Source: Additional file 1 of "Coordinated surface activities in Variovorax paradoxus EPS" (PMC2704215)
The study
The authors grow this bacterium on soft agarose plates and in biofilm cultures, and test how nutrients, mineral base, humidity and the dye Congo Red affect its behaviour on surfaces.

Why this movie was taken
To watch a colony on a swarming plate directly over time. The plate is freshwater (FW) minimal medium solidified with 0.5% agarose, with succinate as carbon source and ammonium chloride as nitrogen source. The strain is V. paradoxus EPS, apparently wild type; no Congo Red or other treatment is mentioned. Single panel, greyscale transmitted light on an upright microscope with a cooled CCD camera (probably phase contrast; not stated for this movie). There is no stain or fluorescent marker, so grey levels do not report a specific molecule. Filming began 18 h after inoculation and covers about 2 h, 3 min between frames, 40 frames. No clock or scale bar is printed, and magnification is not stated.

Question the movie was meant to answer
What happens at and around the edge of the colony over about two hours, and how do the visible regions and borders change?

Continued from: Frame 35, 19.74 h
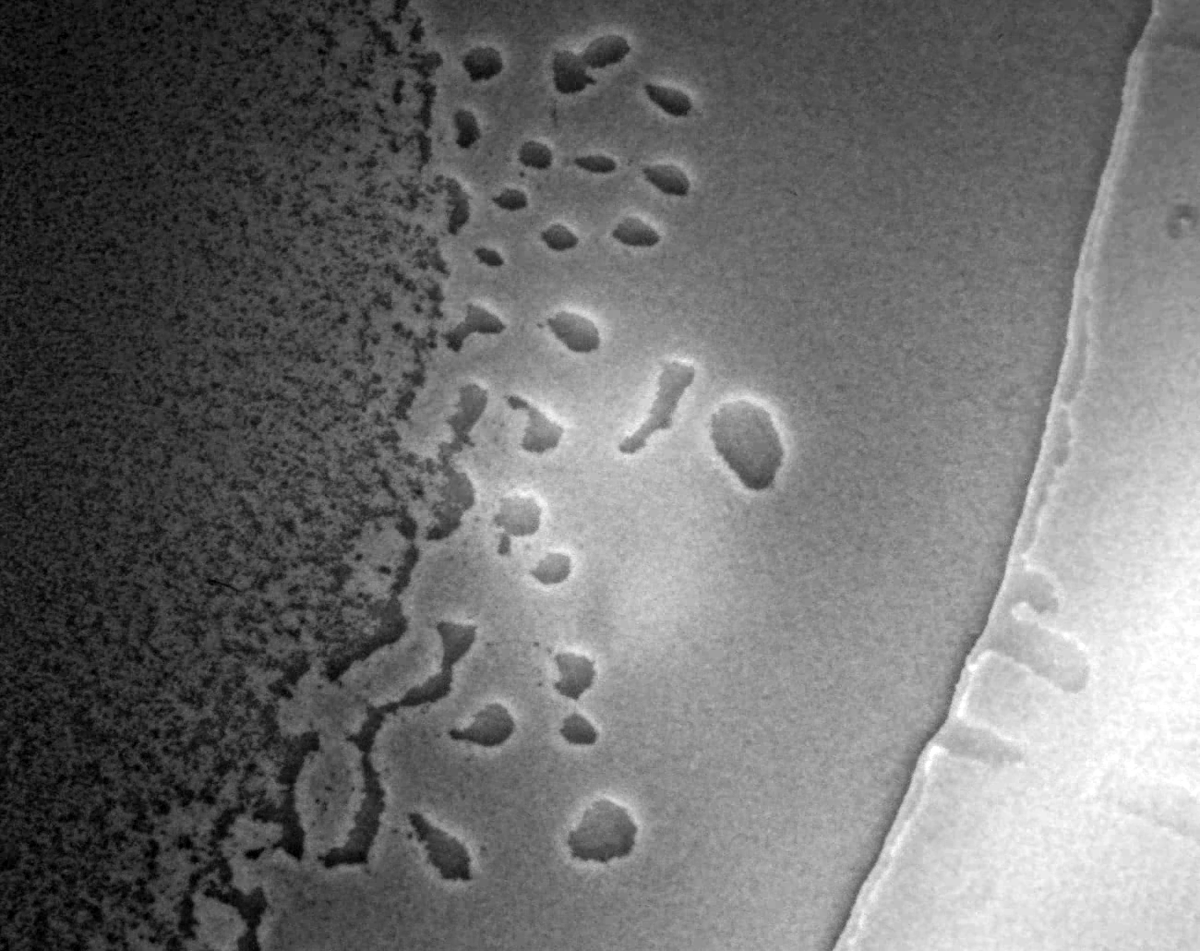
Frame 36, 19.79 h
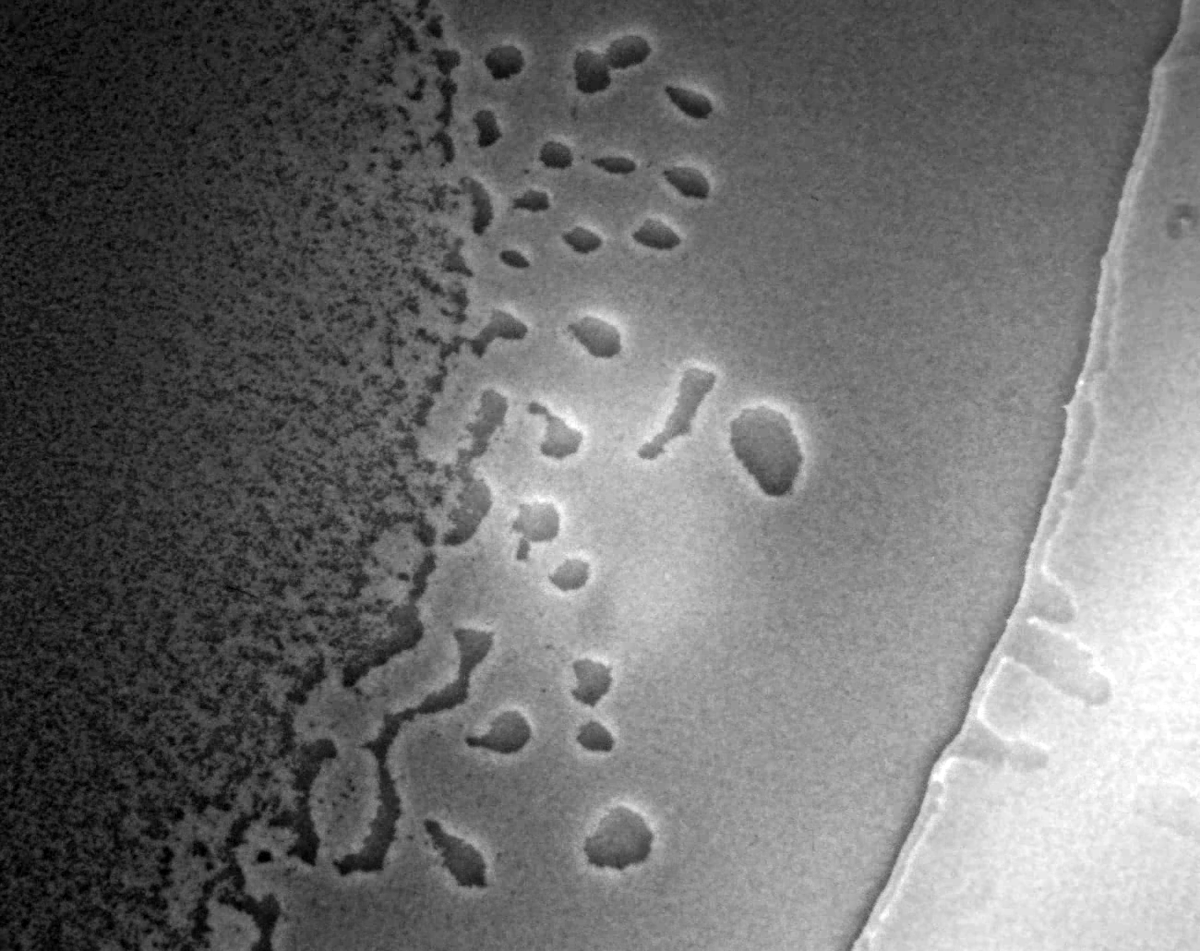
The colony's film keeps advancing, but its contact line snags at a new site. A sharp step forms in the rim along the fringe, beside a bright speck: the rim above gains clearly more ground than the rim below, which probably marks another brief pin like the one that later released. Below the step, the patchy fringe evens into a smooth strip. The lobe's narrow neck fills and it becomes a broad-based wedge, while the replacement finger flares at its base and its tip gains only a little more than the rim, fitting growth in bursts.

A small ring-like mark ahead of the rim stays put while the film closes on it, but it may lie in the optics.

Behind, the fringe side remains graded in speed: specks inside the cell zone move as fast as the rim or slightly faster, the speckled border gains about a tenth more than the outer clusters, and those clusters are slowest. The border now nearly touches a two-lobed cluster, consistent with the cell zone catching its outliers. No new cluster clearly detaches, so break-up is intermittent.

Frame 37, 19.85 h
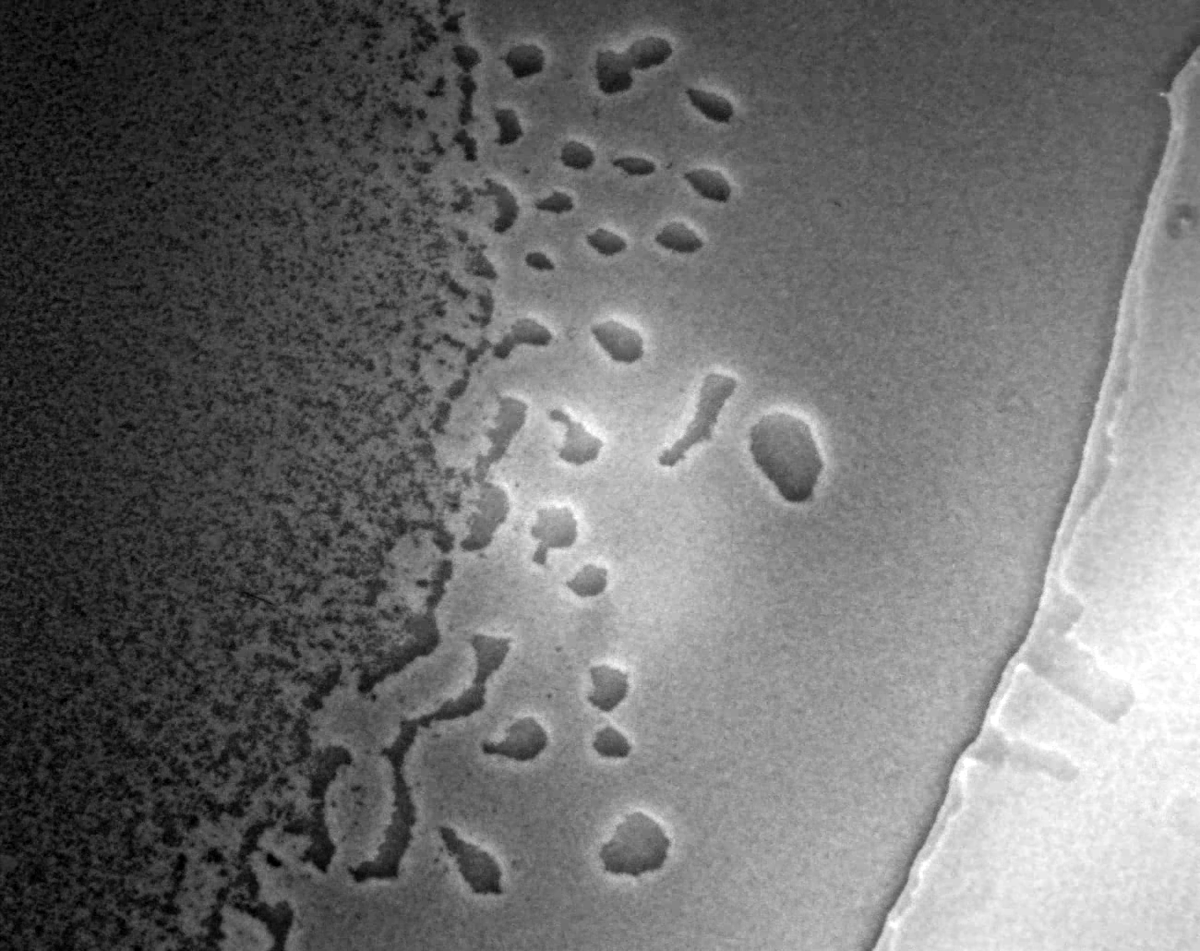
The colony's contact line is still catching and releasing. The step beside the bright speck along the fringe straightens into a nearly continuous rim, as expected when a brief pin lets go. A new sharp kink forms farther along, near the upper end of the visible margin, where the rim beyond gains clearly more ground. The ring-like mark still does not move as the film approaches it.

Among the projections, the replacement finger again extends faster than its base, though its neck is thin and faint and might break as its predecessor did. The neighbouring tongue ends more squarely, while the rim absorbs much of the wedge beside it.

Behind, a stalk that had almost separated from its cluster rejoins it, so cohesion or surface tension can reverse a near break; drag does not always win. On the fringe side the speckled border and inner clusters gain about a tenth more than the outer ones, and specks deeper in move almost half as fast again, so the cell zone is still closing on its outliers from behind.

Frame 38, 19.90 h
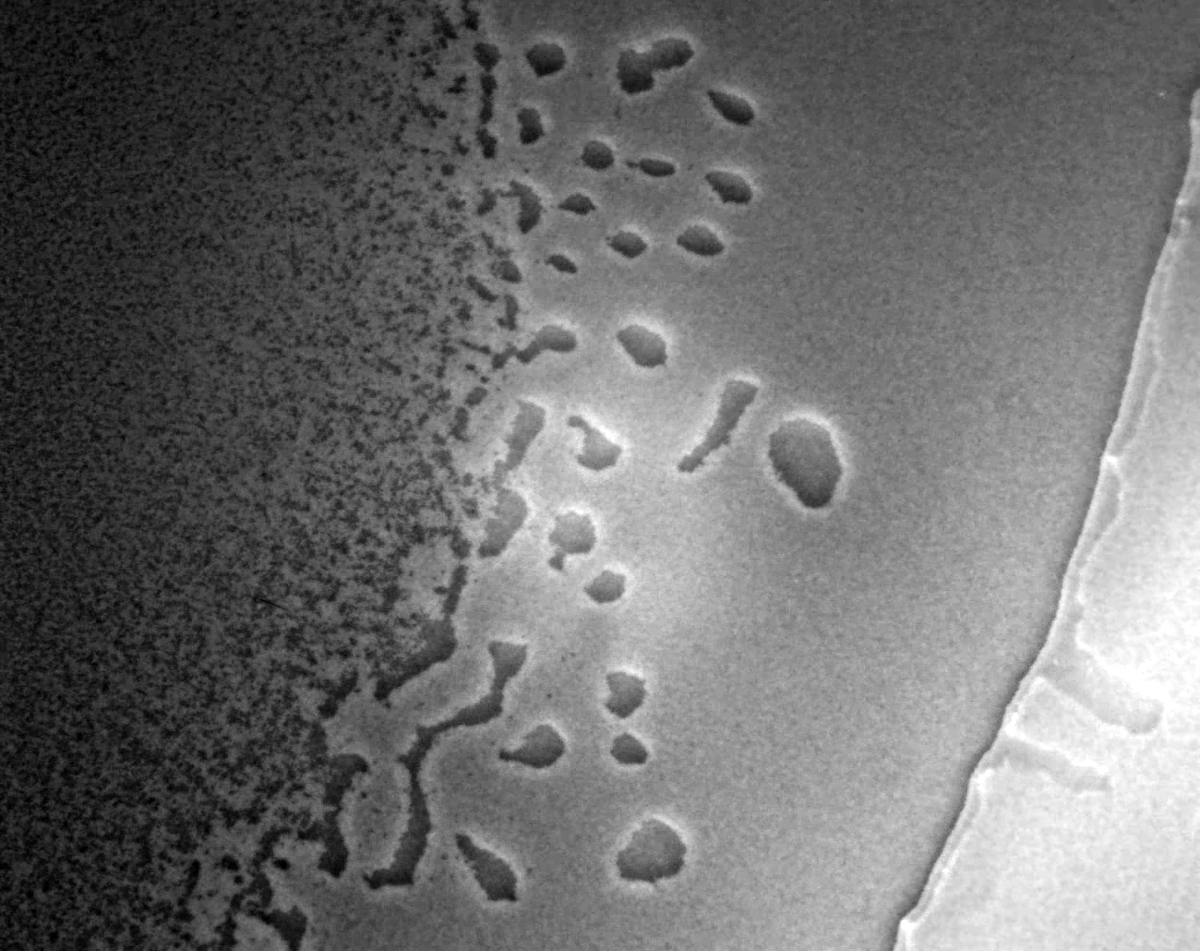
The colony's contact line releases from its latest snag. The kink near the upper visible end straightens as the rim there gains ground, and the bright speck it sat on stays put and now lies inside the film. That is clear evidence for brief pinning by particles on the gel, and against much plate drift. The film also reaches the ring-like mark. Farther along, the rim meets another bright speck and forms a small step.

Both long projections now extend faster than their bases. The replacement finger thickens along its faint neck instead of breaking as I suggested it might, probably because liquid still feeds it. The neighbouring tongue lengthens and its squared end rounds.

Behind, the cell zone keeps closing on the fringe side: the speckled border gains about a tenth more than the outer clusters, and the specks deeper in over 40% more. The border now appears to touch the two-lobed cluster's tail. The rejoined stalk thins at its link again, so cohesion and drag remain closely balanced there.

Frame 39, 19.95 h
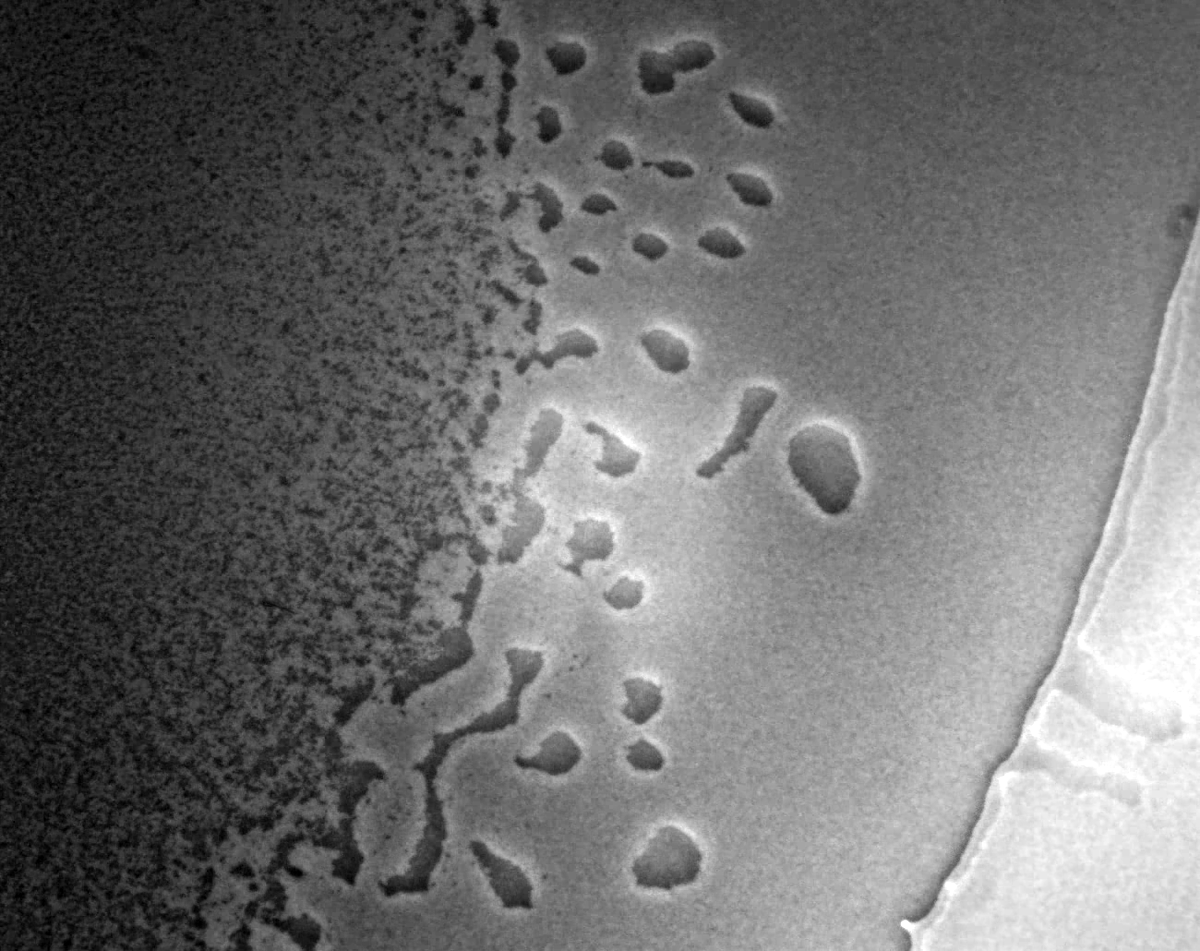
The colony's film keeps advancing, and its contact line is now held at one point. At the end of the rim below the replacement finger, the margin hooks into a sharp spike at a bright speck that stays put, while the rim just above gains clear ground. Farther up, the step in the fringe smooths out. Both fit repeated catching and release at particles on the gel. The ring-like mark now lies inside the film, neither moving nor catching the rim. The replacement finger's tip again gains more than its base, without breaking. Its neighbour lengthens less, and its end becomes faint and ragged.

Behind, clusters and speckled border move outward, faster on the fringe side, with little change in form; there the border and the faster specks behind it still gain on the outer clusters. Tiny specks ahead of the long ribbon stay in place as its head approaches, so they are probably stuck to the gel rather than suspended in the flow. The stalk remains attached to its cluster, and its link looks slightly thicker, so cohesion is still holding against drag.

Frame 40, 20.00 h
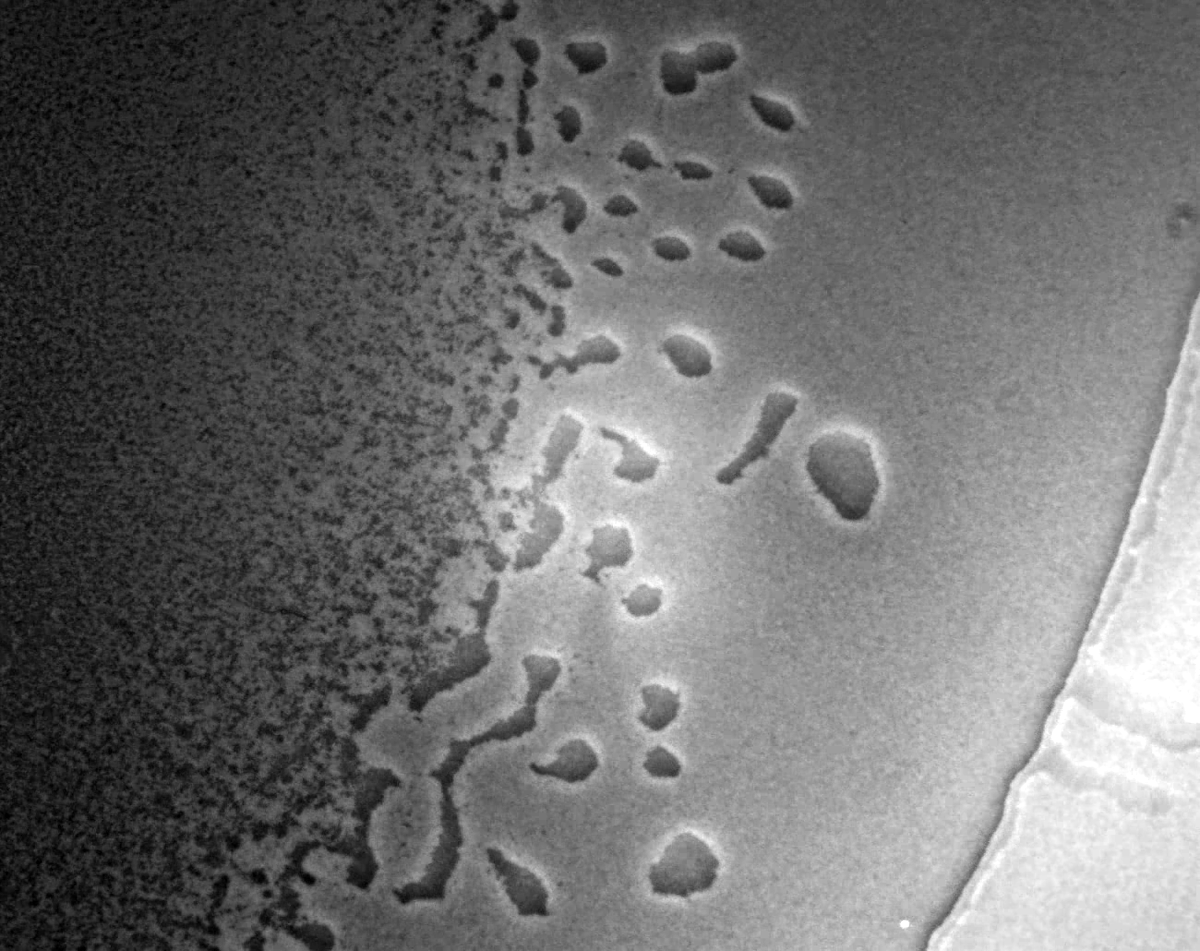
The colony's contact line releases again, while its clusters keep exchanging material. Below the replacement finger, the spike disappears as the rim moves on, and the bright speck that held it stays put and now lies just inside the film. This is another clear catch-and-release at a particle on the gel. The replacement finger keeps lengthening, its tip gaining nearly half as much again as its base, and it remains unbroken to the last frame. The neighbouring tongue's faint end has now reached the limit of view, so its pace can no longer be judged.

Among the scattered clusters, one loses its trailing thread. The bead at its end lags to about half its neighbours' pace, and the cluster behind now carries it as a small nub. Shedding and recapture fit drag on small parts of cohesive masses. The long ribbon thins below its head and at its bend, possible future breaks. Two tiny specks ahead of that head are still in place, which supports their being stuck to the gel; a nearer one has faded in the ribbon's halo.

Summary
The *Variovorax paradoxus* colony probably spreads as a layered system. A thin, cell-poor film wets the agarose, dark clusters ride behind it, and a densely speckled zone, probably cells, follows. The film advances throughout, from 18.00 to 20.00 h. It keeps nearly the same pace on the finger's side, but speeds up by about two thirds on the fringe side by 19.28 h. The strain is known to release an exudate containing wetting agent on soft agarose, even without swarming [PMC3283707]. Surfactant, osmotically drawn water, growth and flagellar motility could all drive the film, but none is measured here. The clusters fan apart from 18.46 h while largely keeping their shapes, and the populated zone enters by 18.72 h.

At the contact line, tongues fuse (18.97 h), sharpen into a finger (19.08–19.49 h), break (19.54 h) and regrow from the rim (19.59–20.00 h). The rim also catches and releases at bright specks, most clearly at 19.28–19.38 h and from 19.85 to 20.00 h. Behind it, strands break and clusters shed and recapture fragments. On the fringe side, specks deep in the cell zone move up to about 40% faster than the clusters, roughly as fast as the rim, and the border slowly closes on its outliers. Cohesion and drag against the gel would explain this, if the clusters are packed cells.

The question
The movie answers partly. Its description is clear: the margin advances as a continuous rim with local projections, carrying scattered clusters and a populated zone outward (18.00, 19.08, 19.54 and 20.00 h). The gap between rim and clusters stays nearly constant near the large oval cluster but widens by about a third on the fringe side, where the cell zone closes on the clusters from behind. Drift is not the cause, because specks on the gel stay in place from the start and are overtaken by the film. The ring-like mark is no evidence, because it looks unchanged under the film and may lie in the optics. The movie cannot show what the regions contain, what drives them, or absolute speed.

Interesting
First, fingers form ahead of the rim without visible clusters and regrow after breaking. This could mean surfactant-assisted wetting. In *Pseudomonas aeruginosa*, flow along surface-tension gradients and osmotic water influx have been proposed to form swarm tendrils [PMC10327653]. I am moderately sure that wetting is involved, but not that surfactant is. Surfactant-deficient and flagellar mutants, drop-collapse assays and tracer beads on the gel would separate wetting from motility.

Second, on the finger's side everything travels at one pace, but on the fringe side the clusters are slower than both the film's rim and the specks behind them. The specks also keep much of their pattern over 3 min while moving, which suggests a carried sheet more than independent swimming. I am sure of the speeds, less sure of passive carriage or of drag on the clusters. Fluorescent cells mixed with inert beads would show whether cells move relative to fluid.

Third, clusters appear to pinch off the dense border, then shed and collect small fragments; at least two fragments lag at half pace and are picked up by the next cluster. The shape changes are clear, but cell identity is uncertain, since gaps in a layer could also merge and split. Higher magnification, membrane dye and height profiling would decide, and matrix-deficient mutants would test cohesion.

